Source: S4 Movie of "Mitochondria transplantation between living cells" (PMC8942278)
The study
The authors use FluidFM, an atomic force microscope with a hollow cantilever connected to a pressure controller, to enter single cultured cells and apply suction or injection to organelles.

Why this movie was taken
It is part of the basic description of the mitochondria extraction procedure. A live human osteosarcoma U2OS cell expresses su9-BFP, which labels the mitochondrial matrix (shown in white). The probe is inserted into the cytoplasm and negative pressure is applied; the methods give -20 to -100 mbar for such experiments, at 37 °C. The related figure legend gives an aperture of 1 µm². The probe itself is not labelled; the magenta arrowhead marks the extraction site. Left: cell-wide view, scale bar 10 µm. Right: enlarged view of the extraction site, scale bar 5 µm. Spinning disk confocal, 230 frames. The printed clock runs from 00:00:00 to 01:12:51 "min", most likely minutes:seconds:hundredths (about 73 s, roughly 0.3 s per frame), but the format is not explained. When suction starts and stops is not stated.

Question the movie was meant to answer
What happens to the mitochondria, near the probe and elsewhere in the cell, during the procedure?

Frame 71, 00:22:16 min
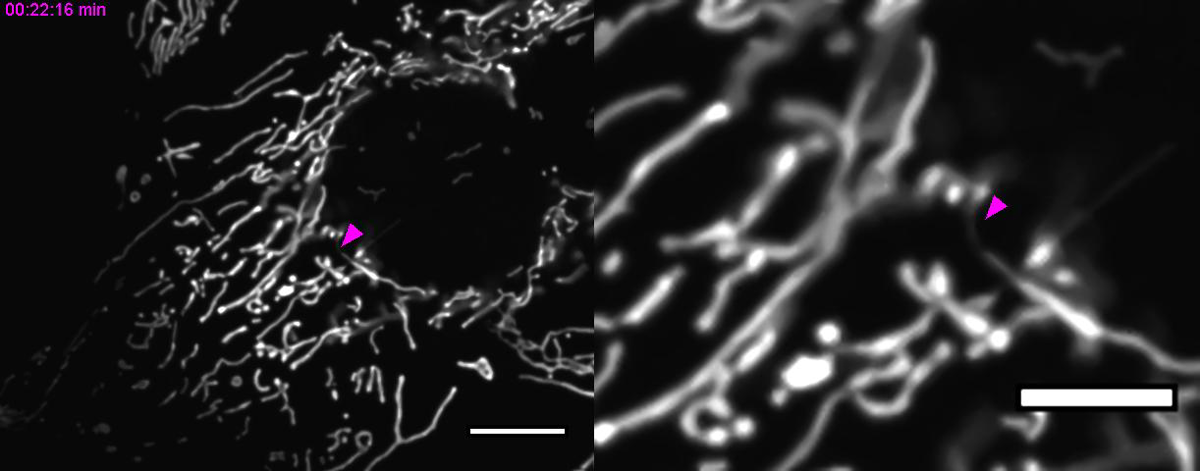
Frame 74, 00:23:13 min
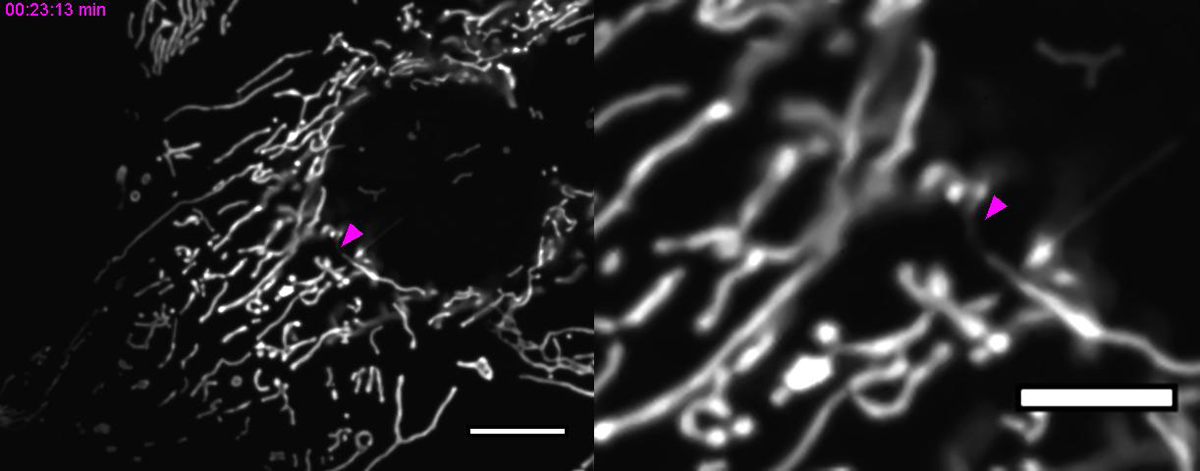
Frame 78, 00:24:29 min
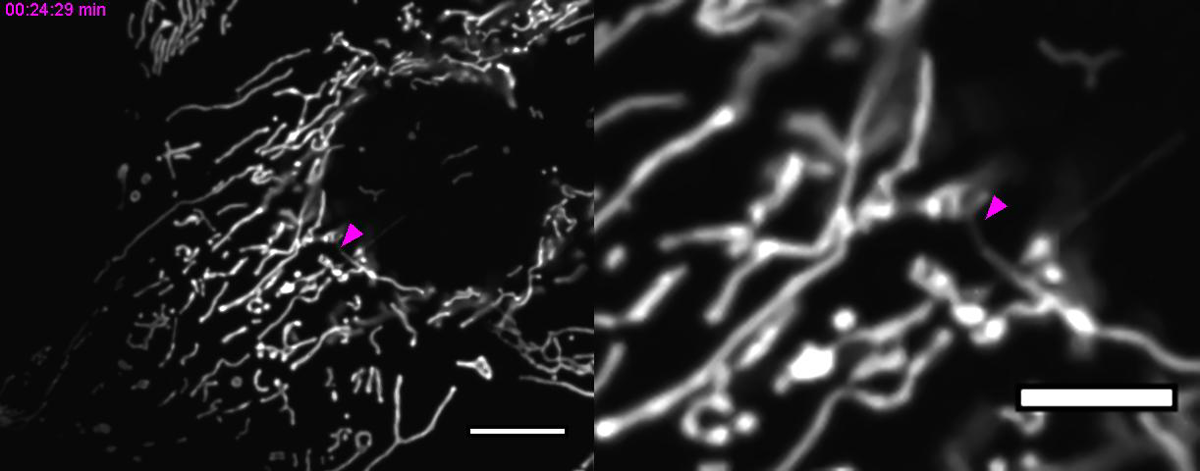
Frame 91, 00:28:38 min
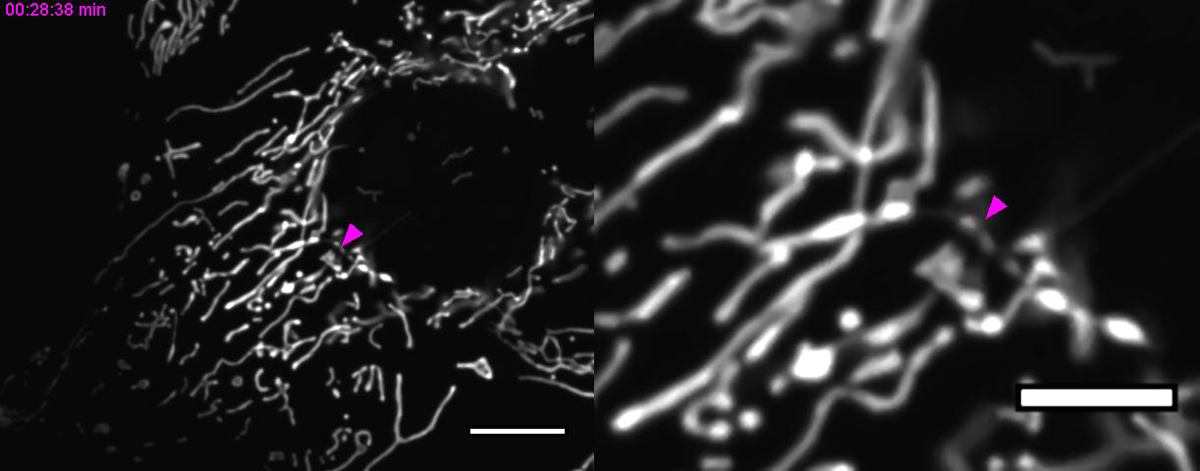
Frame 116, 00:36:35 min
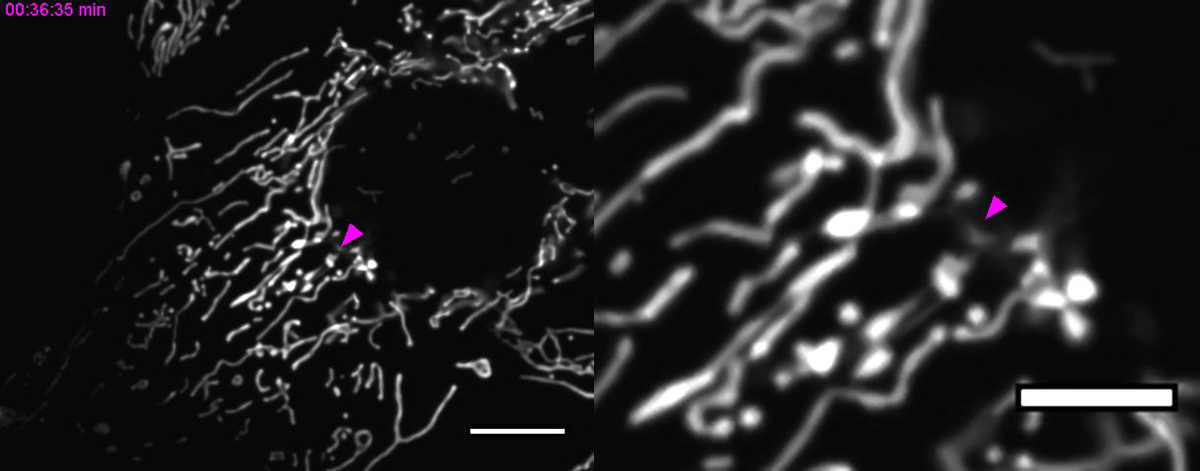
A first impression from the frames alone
A remote mitochondrial end slides about 2-3 µm toward the site and compacts while its neighbours barely move. Seen: this tubule reaches the border of the enlarged view at first. By about frame 86 it shows a bright free end inside the view. By about frame 138 that end has moved roughly 2-3 µm along the tubule's own line toward the site and become a bright ellipsoid, then it stops. This is my estimate from the contact sheets, and tip and centroid are hard to separate. The average inward movement at 10-15 µm was only about 0.2 µm, and the C-shaped neighbour hardly moves. Inference: the pull travels along individual long mitochondria like ropes rather than decaying smoothly through the cytoplasm. Averages by distance would hide this, and it qualifies the notes' statement that distant mitochondria were unaffected. Alternatives are a coincidental motor-driven slide, or a far end that moved into the plane.

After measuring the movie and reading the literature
Far mitochondrial end shortens into a bead
While a probe sucks at one spot in a cell, the far end of one long mitochondrion about 12-16 µm away shortens by about 5 µm and rounds into a bead while close neighbours shift by about 0.5-1 µm, which looks like the beading that the authors already describe as spreading along connected mitochondria.

What cannot be tested comes first: the movie has no pressure record, no membrane label and no no-suction control, and the claim concerns one tubule in one cell. Far-end retraction did not repeat everywhere: it was measured in 1 of 4 other movies (S6, 2 of 3 ends), while in S5 and S9 tubules beaded with little movement of the far end and none was seen in S7.

The event itself is real. The end can be followed from frame 1 in the cell-wide panel, just outside the enlarged view. It travels about 5 µm, from about 16 to 11.5 µm from the arrowhead; both panels agree once the tip is in both. Of 22 ends tracked at 13-17 µm in frames 78-138, it alone moved in by more than 1 µm; the median was 0.23 µm. But 20 of 42 ends were lost, and two ends at 9-13 µm moved 1.4 and 1.1 µm, so it is the extreme case among the ends that could be followed.

The first reader's refuting condition is half met: the end already moved at 0.08-0.11 µm/s in frames 14-44 and 54-73, and at 0.09 from 78 to 116. What is new is a threefold acceleration in frames 116-138, when beads form across the region.

'Slides' is misleading for the fast phase. In frames 112-138 the outer edge of the bright segment moves 1.8-1.9 µm, the inner edge only 0.1-0.3 µm, and the segment thickens. That fits an end collapsing into a bead better than a rope being reeled in. The inner edge may, however, be the junction with a side branch, and before frame 112 it is not well defined. Tension through a connection to the aspirated part is my inference; faint threads support it.

The idea that the pull acts along individual mitochondria is already the paper's: it says that the shape change travels along membrane-connected tubules for tens of micrometres, sketches it in S5A, shows an affected beside a control mitochondrion in S6 Fig, and prints this cell in Fig 2F. What remains is a track of one free end, slow then fast, whose slow part may be ordinary motility. A cheap test is two-colour imaging of outer membrane and matrix with a logged pressure step, tracking ends of connected and unconnected tubules.

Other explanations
1. Rope-like reeling-in of the tubule, 15%. For: path-specific motion, small neighbour shift, unclear inner marks before frame 112. Against: inner edge nearly fixed in the fast phase.
2. Motor-driven slide or spontaneous shortening, 12%, strongest for the slow phase. For: about 0.1 µm/s already from frame 14. Against: acceleration together with regional beading; no other tracked end at 9-20 µm exceeded 1 µm in windows 14-44, 54-72 or 164-224.
3. Matrix withdrawing inside a stationary outer membrane, 2%. For: faint lagging tail. Against: the tail closes up; in S6 the outer membrane retracts too. Not testable in S4.
4. Focus change, under 1%. The tip is followed continuously in both panels and neighbours stay in focus.
5. Smooth cytoplasmic flow alone, under 1%. It exists (median 0.23-0.35 µm at 10-16 µm) but is too small.

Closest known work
PMC8942278 (source, opened): nearest. Same cell, same beading, same claim of spread along connected tubules, and affected versus control mitochondria in S6 Fig. Left as new: only the track of one free end (about 5 µm, slow then fast).
PMC10998583 (opened): optogenetic tensile force draws a thin tail from a mitochondrion and the body rounds up; different force, no free-end retraction in the passages read.
PMC5679753 (opened): mechanical force triggers mitochondrial fission; nothing on remote ends in the passages read.
PMC13627768 (opened in part): review of mitochondrial pearling, tension-driven tube analogy; cites Goldstein 1996 on front propagation (not opened).
PMC11853634 (search result only): pearl-necklace mitochondria from phototoxicity.

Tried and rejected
Intensity mass balance along the tubule: clipping and overlapping neighbours make it unsafe. Fixed inner edge over frames 86-124 at one threshold: withdrawn before frame 112, because it depends on the threshold. Path D tip caught another object. S6 lower-tubule values before frame 20 and at frames 40-45 jump to other objects. S5 lower threshold jumps to other objects. First S6 script failed. S9 scale bar not recovered, so S9 is by eye.

